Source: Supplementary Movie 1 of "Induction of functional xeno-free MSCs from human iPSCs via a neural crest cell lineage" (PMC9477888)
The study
The authors derive mesenchymal stromal cells (XF-iMSCs) from human iPSCs through neural crest cells, without animal-derived components, and test their effects on bone and skeletal muscle. In one part they culture mouse myoblasts in different media and compare their differentiation and movement.

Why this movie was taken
It is one of a set of four comparing culture media. Primary myoblasts from newborn C57BL/6 mice were grown on Matrigel-coated dishes for 3 days in proliferation medium (PM: high-glucose DMEM with 20% FCS, 10% horse serum, chicken embryo extract and FGF2). The other movies use differentiation medium alone, conditioned by XF-iMSCs, or with added peroxidasin. This is a single-panel, greyscale phase contrast view with no fluorescent marker; movement in such cultures was measured with an ImageJ plugin (TPIV). The file has 200 frames; frame interval, total duration and scale are not given, and no clock or label is visible in the frames supplied. Identification rests on file order and caption.

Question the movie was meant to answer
What shape and arrangement do myoblasts have after 3 days in this medium, and do they move, and if so how and where?

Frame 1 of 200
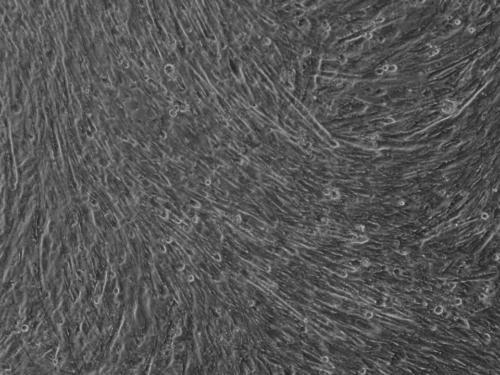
These are primary mouse myoblasts, muscle precursors that either keep dividing or leave the cell cycle and fuse into multinucleated myotubes. In other work, serum and FGF2, both present in this medium, favour division and hold back the muscle differentiation programme, while Matrigel supplies laminin-rich matrix for integrin-based adhesion and crawling. The movie asks what shape and arrangement the cells take under these conditions, and whether and where they move, for comparison with the differentiation media.

After three days the cells already form a nearly confluent sheet of thin spindles packed side by side. Neighbours share an orientation that turns gradually, from steep on one flank, through oblique, to an arc around a less ordered region. Crowded elongated cells typically align this way through contact and steric guidance, so the pattern needs no external cue.

A few much longer, straight profiles with paired bright edges, one ending bluntly beside the arc, are probably early myotubes or bundled cells; without visible nuclei or a marker, fusion is unproven, and some spindles could be fibroblasts. Scattered round, refractile cells may be mitotic, dying or loosely attached. Alignment gives likely axes of travel, but one frame cannot show movement or its direction.

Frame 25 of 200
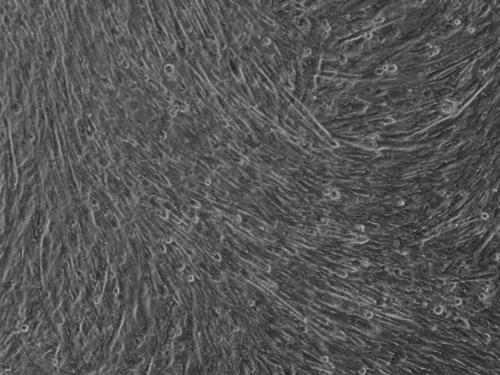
The myoblast sheet is effectively still over this interval. The spindles keep their places and orientation, the long, paired-edge profiles neither lengthen nor shorten, and the well-defined round cells, including a cluster of three unequal bodies inside the arc, stay put without dividing or spreading.

Something does move above the cells. Small, faint or blurred bodies creep in nearly the same direction, roughly along the axis of the steep flank and across the spindles beneath them. The clearest, near the cluster, shifts by about a tenth of a round cell's diameter. A shared direction that ignores the cells' own axes fits passive drift of loose cells or debris in the medium, not crawling.

What the sheet's stillness means depends on the unknown frame interval. If frames are minutes apart, crowding and adhesion could be holding the cells in place. If they are fractions of a second apart, crawling and division would be too slow to register, and the movement to look for would be twitching, which in other work appears once myotubes have built sarcomeres and calcium-release machinery. No twitch appears here.

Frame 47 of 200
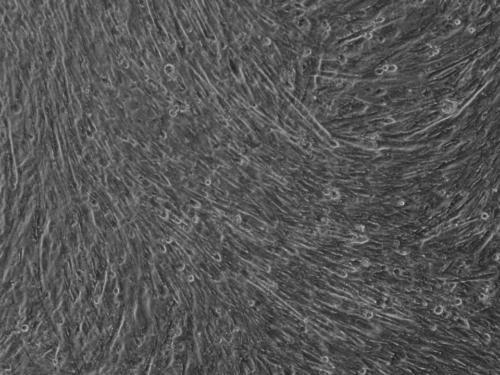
The myoblast sheet still does not move. Spindles in both the well-ordered flank and the more mixed region inside the arc keep their positions and alignment. The long, paired-edge profiles, including the one ending bluntly at the arc, hold their length and ends in every frame, so there is no sign of contraction, crawling or fusion. Only the small, blurred bodies above the sheet keep creeping the same way, at a steady pace.

The continued stillness of the cells now favours closely spaced frames. Over hours, even a crowded culture given serum and FGF2 would be expected to show some cells rounding up, dividing or sliding along their neighbours, yet none of the well-defined round cells divides, flattens or leaves its place. The slow, smooth creep of the loose bodies fits a short recording too, because floating material would usually cross a field quickly. Probably only seconds to a few minutes have passed, so this does not show that the cells are unable to migrate. On that timescale the informative result is the lack of twitching, which fits cells without working, activated contractile machinery, although a mature but unstimulated myotube would also lie still.

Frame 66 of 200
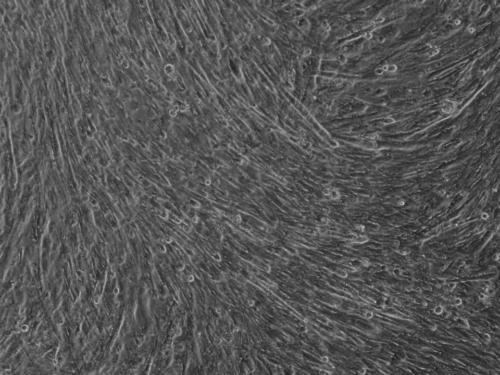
The myoblast sheet remains at rest: spindles, long paired-edge profiles and well-defined round cells all hold their positions through frame 66. Among the dense, obliquely aligned cells below the arc, where the image varies most, the cell tips stay in place while small bodies lying over them creep onward. The variation there is therefore real movement, but of loose material rather than of the myoblasts. Some bodies pause and then move on, probably because they brush against the uneven surface of the sheet.

This adds one point about mechanics. Cells packed this tightly on a shared matrix should be tugged when a neighbour shortens, so a contracting myotube would probably show up as a brief, local shift of the spindles around it. No such shift appears in any frame up to this point, so contraction large enough to see is absent so far. The cells are probably still generating the steady actomyosin tension that keeps them elongated and attached, but balanced tension produces no displacement and cannot be measured here.

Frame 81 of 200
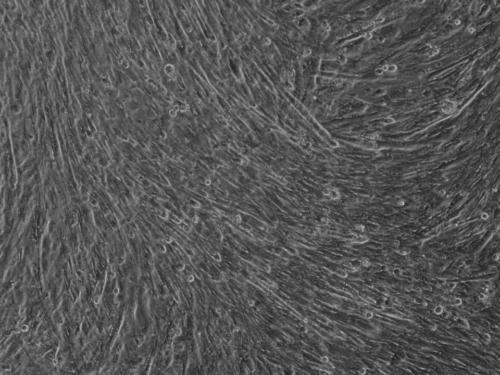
The myoblast sheet stays at rest through frame 81, with no contraction, crawling, division or fusion visible. The clearest test is the long paired-edge profile with the blunt end. If it is an early myotube, shortening should pull that tip back along its axis and drag on the curved cells beside it, yet the tip, the neighbouring arc and the cluster of three round bodies all keep their spacing in every frame. The small loose bodies continue their shared, slow drift without disturbing the cells below.

The tip also neither advances nor visibly ruffles, so it gives no evidence of a growing or crawling end, although fine protrusions could be lost at this resolution. The quiet now covers about two fifths of the movie, which strengthens the case against frequent twitching. It still cannot separate cells without working sarcomeres from excitable myotubes that are simply not firing, and it says little about slow migration while the frame interval is unknown.

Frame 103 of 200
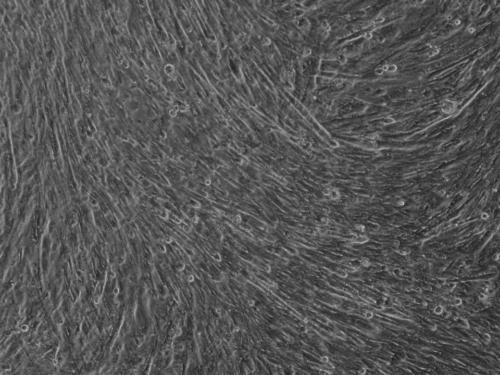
The myoblast sheet is still at rest halfway through the movie, with no twitch, crawling, division or fusion. The blunt-ended profile and the cells curving past it keep their spacing, as do the angular, crossing profiles inside the arc, whose apparent junctions neither open nor merge. These may be cells overlapping rather than fusing, and phase contrast cannot show whether their membranes are continuous.

The cluster inside the arc has three unequal round bodies, which makes a simple late division unlikely and a clump or a dying cell more plausible. It does not jostle or change shape, while a small loose body close by has by now drifted about a third of a round cell's diameter. That contrast shows what unattached material does in this dish, so the cluster and the other well-defined round cells are probably held by the sheet or wedged between spindles, though that does not show they are alive.

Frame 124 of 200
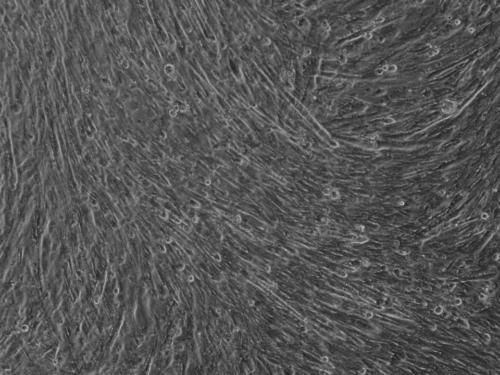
The myoblast sheet is still at rest through frame 124. The blunt-ended profile, the arc beside it, the crossing profiles and the cluster of three round bodies keep their shapes and spacing, so there is again no visible twitch, crawling, division or fusion. The loose bodies over the sheet drift on.

The less ordered region inside the arc is a useful test of collective movement. The oblique cells pass smoothly into the arc, but at the crossing profiles their alignment breaks down in a comet-shaped (+1/2) defect, with a three-armed (−1/2) defect close by. In other work, primary mouse myoblasts behave as a contractile active nematic, in which comet-shaped defects move toward their tails, annihilate with three-armed ones and concentrate compressive stress and fusion (PMC13594122); in C2C12 sheets such flows were followed over hours (PMC10019763). Here the cells around the defects neither flow nor rotate. Either matrix, adhesion and crowding hold them, or, more probably, the recording is too short for such slow flow to show. The alignment therefore records earlier growth and rearrangement, not movement seen in this movie.

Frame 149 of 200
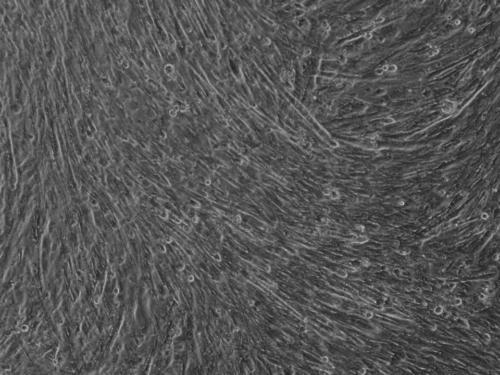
The myoblast sheet stays at rest through frame 149, with no twitch, crawling, division or fusion. The blunt-ended profile, the crossing profiles and the curved cells beside them keep their lengths and contacts. Slow changes in brightness near the far end of the blunt-ended profile come from a large, out-of-focus floating body passing over it, so they do not report a change in the profile itself.

The cluster of three round bodies also keeps its outline. In other work, blebs on dying cells swell and retract over tens of seconds to minutes as the actomyosin cortex contracts, so its constant shape gives no support to active blebbing. A settled clump of round or already dead cells fits at least as well, although a very short recording could hide slow blebbing.

For the comparison between media, this culture so far serves as a quiet baseline: aligned cells without detectable contraction. That fits proliferation medium restraining maturation, but the medium's role can only be judged against the other movies.

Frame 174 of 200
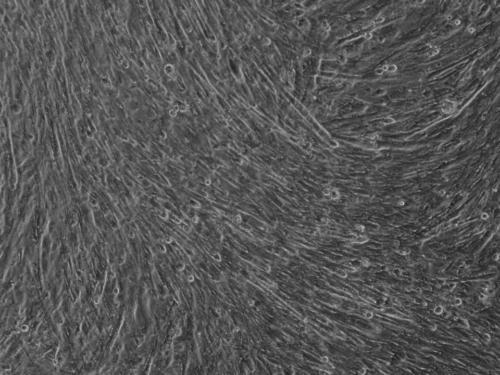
The myoblast sheet stays at rest through frame 174, with no twitch, crawling, division or fusion. The blunt-ended profile, the arc beside it and the round clusters keep their shapes and spacing, while the loose bodies go on drifting.

A narrow, phase-dark slit among the obliquely aligned cells gives one further check. If it is a gap in the sheet, neighbours pulling harder would widen it and cells crawling in would close it, yet its outline holds. It could instead be a thick or shaded cell, which phase contrast alone cannot settle.

Nearly nine tenths of the movie now passes without coordinated shortening. Particle-image velocimetry on this culture could still return small vectors, but they would follow drifting material rather than muscle cells, so a low velocity here should not be read as weak contraction or slow migration. In other work, cultured mouse myotubes contract spontaneously without nerves (PMC6190753); no such contraction large enough to see has occurred in this field. Silent but excitable myotubes and slow migration remain possible.

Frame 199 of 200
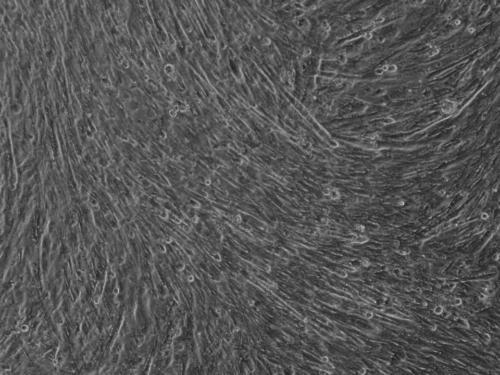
The myoblast sheet ends the recording as it began, at rest: from frame 174 to 199 the blunt-ended profile, the crossing profiles, the dark slit and the cluster of three round bodies all hold their shapes and spacing, with no twitch, crawling, division or fusion. Only the loose bodies have moved. Since frame 1 the clearest has travelled about two thirds of a round cell's diameter, straight across the spindles below it, and has grown sharper as if settling toward the sheet.

So, after three days in proliferation medium, these cells form a dense sheet of aligned spindles with a few long, possibly fused profiles, and the cells themselves show no detectable movement in any frame. The simplest explanation is that most are still unfused myoblasts without working sarcomeres, as serum and FGF2 would favour, filmed too briefly for migration to show. Silent but excitable myotubes would look the same. Nuclear and myosin heavy chain staining would test for fusion and maturation, electrical stimulation for contractility, and hours of filming for migration.

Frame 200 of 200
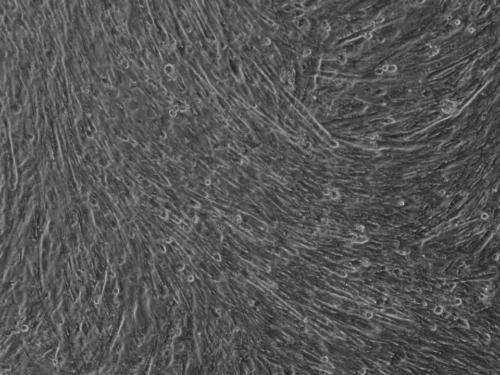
The myoblast sheet does not change between the last two frames: spindles, cell tips and round refractile cells among the obliquely aligned cells all keep their positions, and the faint contrast differences are no larger than flicker. The loose bodies drift too slowly for one step to show it.

Because these frames are consecutive, the pair adds one limited point: nothing is caught in mid-shortening. Crawling, division and fusion are too slow for a single step to test, unless frames are far apart. The conclusion stands: a crowded, aligned culture, probably mostly unfused myoblasts, with no detectable contraction or migration. The companion films give this quiet its meaning. Cultures kept three days in differentiation medium twitch, weakly and locally in the plain medium and more strongly with peroxidasin or XF-iMSC-conditioned medium. This fits proliferation medium holding back sarcomere assembly and excitability, although one field per medium and no staining leave that as the likely reading, not a proven cause.

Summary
Primary mouse myoblasts either keep dividing or leave the cell cycle, fuse into myotubes and assemble sarcomeres. In other work, serum and FGF2 favour division and restrain differentiation, while laminin-rich Matrigel supports adhesion and crawling. In frame 1, after three days in proliferation medium, the cells already form a nearly confluent sheet of thin, aligned spindles whose orientation turns gradually from a steep flank into an arc. Crowding and contact guidance probably built this order before filming. A few long, paired-edge profiles could be early myotubes or bundled cells.

From frame 1 to 200, no frame shows a twitch, crawling, division or fusion. The blunt-ended profile, the neighbouring arc and the round-cell clusters keep their shapes and spacing in frames 66, 103, 174 and 200. The only movement is a slow, shared drift of small, often blurred bodies above the sheet, across the spindles' axes, which fits loose cells or debris carried by the medium. The likeliest explanation for the still sheet is mostly unfused cells without working sarcomeres, filmed too briefly to reveal migration. Silent, excitable myotubes would look the same. Elapsed time is unknown, so no speed or duration can be given.

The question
The movie answers partly. Shape and arrangement are clear from frame 1: most cells are narrow spindles packed side by side in a curving, aligned sheet, with a few longer profiles and scattered round cells. The cells do not detectably move: frames 1, 66, 103, 174 and 200 show matching positions, and no frame between them catches a contraction large enough to see. What moves is loose material over the sheet; the clearest body travels about two thirds of a round cell's diameter from frame 1 to 199, so velocimetry vectors here would not report cell migration.

The companion films show what contraction looks like. In plain differentiation medium at least five weak, local twitches last about three to five frames each; with peroxidasin there are about eight stronger bouts; in XF-iMSC-conditioned medium contraction is almost continuous, with a long pause late on. If the frame interval is the same, twitches this short in frames suggest that each film covers probably seconds to a few minutes, too little to judge migration. The contrast fits proliferation medium restraining contractile maturation, but it rests on one field per medium, and fusion and cell identity remain unproven without markers.

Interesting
First, the alignment breaks down at the crossing profiles inside the arc, where a comet-shaped (+1/2) defect lies close to a three-armed (−1/2) one. In other work on primary mouse myoblasts, fusion events gather near comet-shaped defects, where the predicted compressive stress is high (PMC13594122). The defects are clear in the orientation of the cells; any role in fusion here is a guess. Hours of filming, traction-force microscopy and myosin inhibition would test it.

Second, long paired-edge profiles occur despite the proliferation medium, including one that ends bluntly at the arc. Crowding may have let some cells differentiate and fuse early. Confidence is low, because bundled or overlapping cells fit too. In other work, primary mouse myoblasts fuse after one to two days in differentiation medium, but isolated contractions were seen from days four to seven (PMC6190753), so a young myotube could well be silent. Nuclear, membrane, myogenin and myosin heavy chain labelling would distinguish these, and electrical stimulation would test contractility.

Third, the well-defined round, refractile cells, including a cluster of three unequal bodies, stay fixed while small loose bodies drift past. The fixed ones are therefore probably anchored to or trapped by the sheet; they may be dead or loosely spread, and mitosis is less likely for the cluster but not excluded for single cells. Viability dye, annexin V, phospho-histone H3 and gentle washing would help.

